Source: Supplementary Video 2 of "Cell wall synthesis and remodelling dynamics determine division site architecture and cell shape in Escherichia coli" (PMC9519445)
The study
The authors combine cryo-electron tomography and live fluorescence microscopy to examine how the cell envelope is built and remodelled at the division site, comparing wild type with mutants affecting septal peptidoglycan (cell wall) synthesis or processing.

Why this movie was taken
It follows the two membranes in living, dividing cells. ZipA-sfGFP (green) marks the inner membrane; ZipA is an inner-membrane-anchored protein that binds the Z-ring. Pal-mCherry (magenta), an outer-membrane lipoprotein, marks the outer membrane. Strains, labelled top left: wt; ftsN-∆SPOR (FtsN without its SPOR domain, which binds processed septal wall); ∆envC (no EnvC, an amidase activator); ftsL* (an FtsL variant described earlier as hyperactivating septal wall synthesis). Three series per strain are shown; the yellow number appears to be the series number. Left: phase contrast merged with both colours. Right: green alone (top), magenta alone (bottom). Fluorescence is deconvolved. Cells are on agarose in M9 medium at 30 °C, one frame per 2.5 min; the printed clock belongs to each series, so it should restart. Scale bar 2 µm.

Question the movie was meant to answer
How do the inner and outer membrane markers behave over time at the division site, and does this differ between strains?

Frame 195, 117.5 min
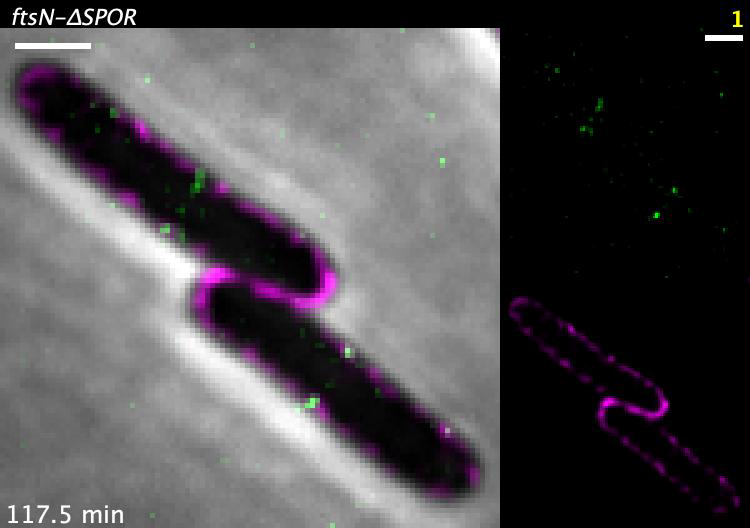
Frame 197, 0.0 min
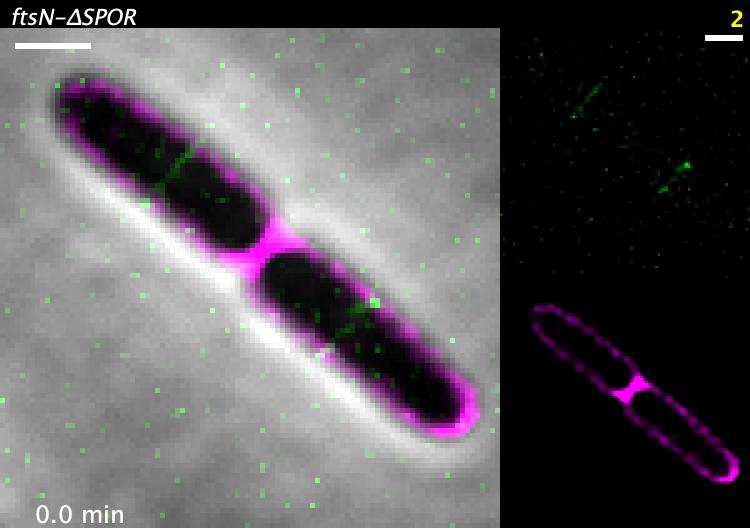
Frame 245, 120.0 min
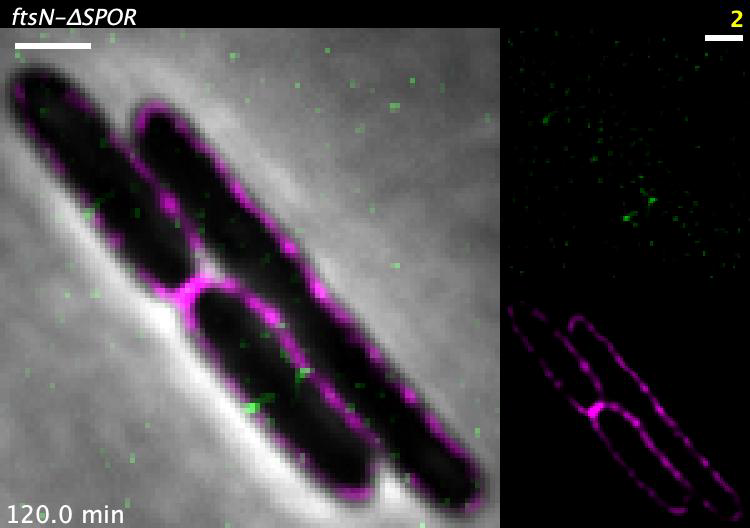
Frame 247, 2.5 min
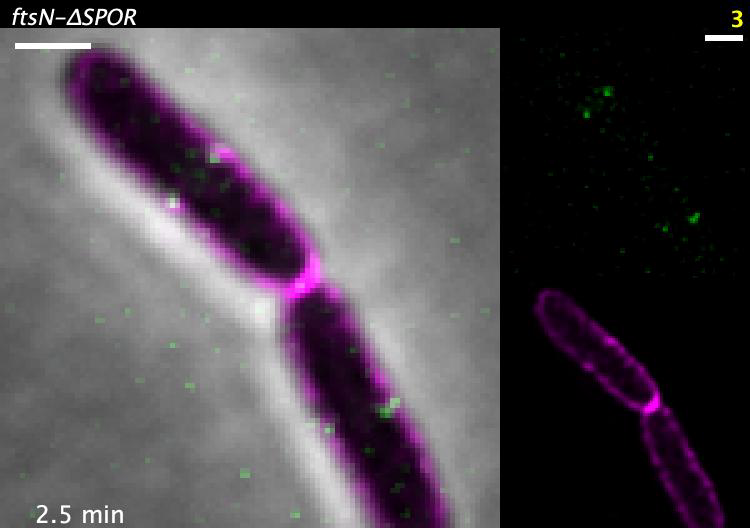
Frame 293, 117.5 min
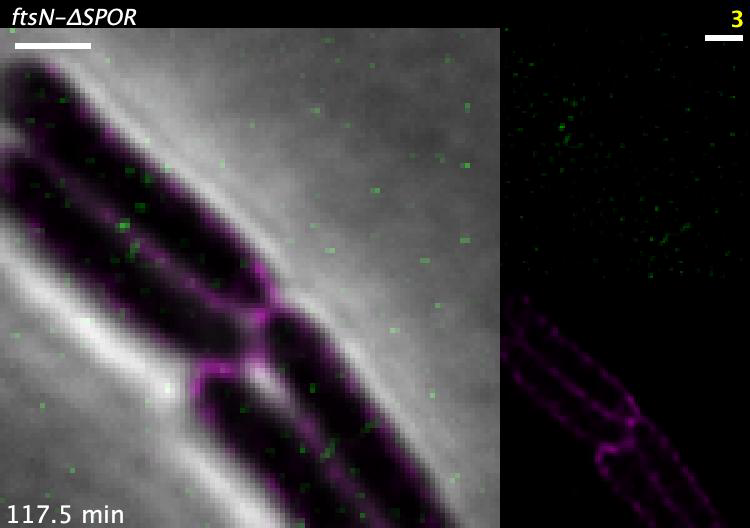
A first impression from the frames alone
A constricting cell abandons its septum, fills in the notch and keeps growing, while Pal outlasts ZipA at the site. Seen: at 50 min this cell has ZipA and Pal at both edges of a notch, much like its sister. ZipA is lost by 75-80 min. Pal spots still flank the site at about 100 min, and by 120 min the cell is one unpinched rod of roughly twice its starting length, while the sister has divided. Known: SPOR helps hold FtsN at the septum, where FtsN activates FtsWI. Inference: constriction may stay reversible until septal synthesis sustains itself, and an abandoned septum may be remodelled into side wall. Lingering Pal suggests that the outer-membrane or wall mark survives the inner ring for tens of minutes. This is one cell, and the background predicts slow constriction rather than retreat.

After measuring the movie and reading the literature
One half-started division is abandoned, not erased
In one filmed mutant E. coli cell the inner division ring vanished within about ten minutes after a shallow pinch had formed; the pinch then stopped deepening but did not measurably disappear, the outer-membrane marker faded slowly, and the cell grew on as one long rod while its sister divided.

The cause of this event is untested: the movie has no reporter of FtsN, wall synthesis or stress, no z-stack, and counts too small to compare strains. What follows describes one cell.

E. coli divides when a Z-ring directs inward growth of the septal wall and the outer membrane follows. FtsN activates this synthesis and its SPOR domain helps keep it there. The paper asks how fast the two membranes close; this is a site that does not close within the film.

In ftsN-∆SPOR series 2, two sister cells build matching ZipA and Pal sites over the first hour. Between 65 and 70 min the right-hand cell loses most of its ZipA: the signal falls from 13.6 to 3.6 and is about 1 by 80-85 min, while its sister stays at 13-18 through 95 min. Field-wide bleaching or defocus is therefore excluded. No new ring appears elsewhere in the cell up to 120 min. The loss is earlier and sharper than the first reader's 75-80 min.

The claim that the notch fills in does not hold. On the magenta panel alone, width at the site falls to about 1.45 µm by 65 min and is 1.44 µm at 120 min, 82% of its flanks both times; the sister narrows from 1.42 to 0.36 µm. Against pure arrest, local notch depth eases from 0.35 to 0.23-0.30 µm, about one pixel, and contact with the sister complicates one edge. Two less reliable measures also hinted at widening and were set aside. Arrest is the better description than retreat. The cell lengthens from 7.8 to 13.4 µm, no faster than its sister.

Pal does outlast ZipA. The band across the site fades between 70 and 90 min, but edge enrichment on the free side declines only from about 4 to 2.4 by 120 min. That needs no special mark: Pal moves very slowly, and at two ∆envC sites it remains long after ZipA has left.

Weak retention of FtsN is a plausible cause, since FtsN must stay in the complex to keep it active and this strain makes little septal wall. A stress response dissolving the ring in one cell would look the same. By eye, one of about five mutant sites and none of about eleven wild-type sites failed (p about 0.31), so no strain effect is shown.

The passages and live-imaging figures checked do not report it; the paper infers aborted constrictions only in ∆envC. Counting failures in the authors' full time-lapses would be the deciding test.

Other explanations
1. Single-cell stress (SOS/SulA or light damage) dissolved the ring. FOR: sudden loss, continued elongation, no ring anywhere for 50 min. AGAINST: the sister on the same pad is normal. Untested, no reporter. About 0.4 as trigger; not exclusive with SPOR loss.

2. Septum actually closed, ring left on completion. FOR: ZipA normally leaves before outer-membrane separation, and a Pal band spans the site at 65-80 min, peaking just after ZipA falls. AGAINST: outer width stays about 1.4 µm for 50 min, the band disappears instead of brightening, the halves stay collinear without new poles, whereas A reaches 0.36 µm. A flat closed septum as in ∆envC keeps Pal. No bleaching test. About 0.1.

3. Rotation, focus or bleaching. AGAINST: A is stable in the same frames, mean magenta falls only from about 8.4 to 7.2 from 65 to 115 min, the outline stays sharp. About 0.04 for the ZipA loss; perhaps 0.15 for part of the fading of the mid-band, which is out-of-plane signal.

4. Contact with the sister blocked constriction. FOR: contact nears the site at about 70-80 min. AGAINST: ZipA falls at 65-70 min, when the neighbour's pole is only approaching, and A constricts despite contact. About 0.1.

5. Pal persistence is ordinary. FOR: Pal is slow-moving and wall-bound and remains over an hour at two ZipA-free ∆envC sites. About 0.85; no special memory mark is needed.

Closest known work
Nearest opened: PMC9519445 (source; passages and figures): infers that one of a pair of constrictions aborts in ∆envC. Left as new: a single, directly filmed midcell site in one ftsN-∆SPOR cell, with ring loss, arrested width and Pal decay timed.

PMC9525312 (opened, passages): FtsN must remain with FtsWI to keep septal synthesis going. Same logic; single-molecule tracking, no filmed abandonment in the passages read.

PMC7642682 (opened, passages): ftsN lacking SPOR is a partially functional allele and needs DedD; dedD damX loss filaments. No time-lapse of failure in the passages read.

PMC7066135 (opened, passages): Pal diffuses very slowly and is actively deposited at septa by Tol; explains slow Pal loss, not tested at an aborted site.

PMC5108771 (abstract in search only): in B. subtilis the Z-ring disassembles on prolonged depletion of late division proteins. Same kind of link, different organism, depletion rather than partial allele.

PMC8079713 (abstract in search only): FtsZ treadmilling is essential for constriction initiation in B. subtilis. Different organism and trigger.

Recalled, not tested: blunt halted constrictions in PBP3-inhibited E. coli filaments.

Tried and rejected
First width measure on the merged panel is biased because white ZipA + Pal pixels cancel; it gave an apparent narrowing to 1.23 µm at 70 min and re-widening to 1.44-1.59 by 115-120, which taken at face value would favour partial filling-in. Replaced by the magenta-only panel, where this does not appear. Midline phase brightness and phase-edge notch values were unstable and not used; a check's phase edge (0.68 to 0.11-0.20 µm) would also suggest filling-in but reads 0.47-0.51 before any notch was visible, so it is unreliable. Growth acceleration after ring loss (about 0.04 to 0.08 µm/min) was tested against the sister: she speeds up too (about 0.064 to 0.089, against B 0.052 to 0.076), so it is not linked to abandonment. The 110 min length of B in a check (15.65) and those before 30 min in a check run into neighbours and were ignored. Site counts are by eye on sheets spaced 5-15 min and are approximate.

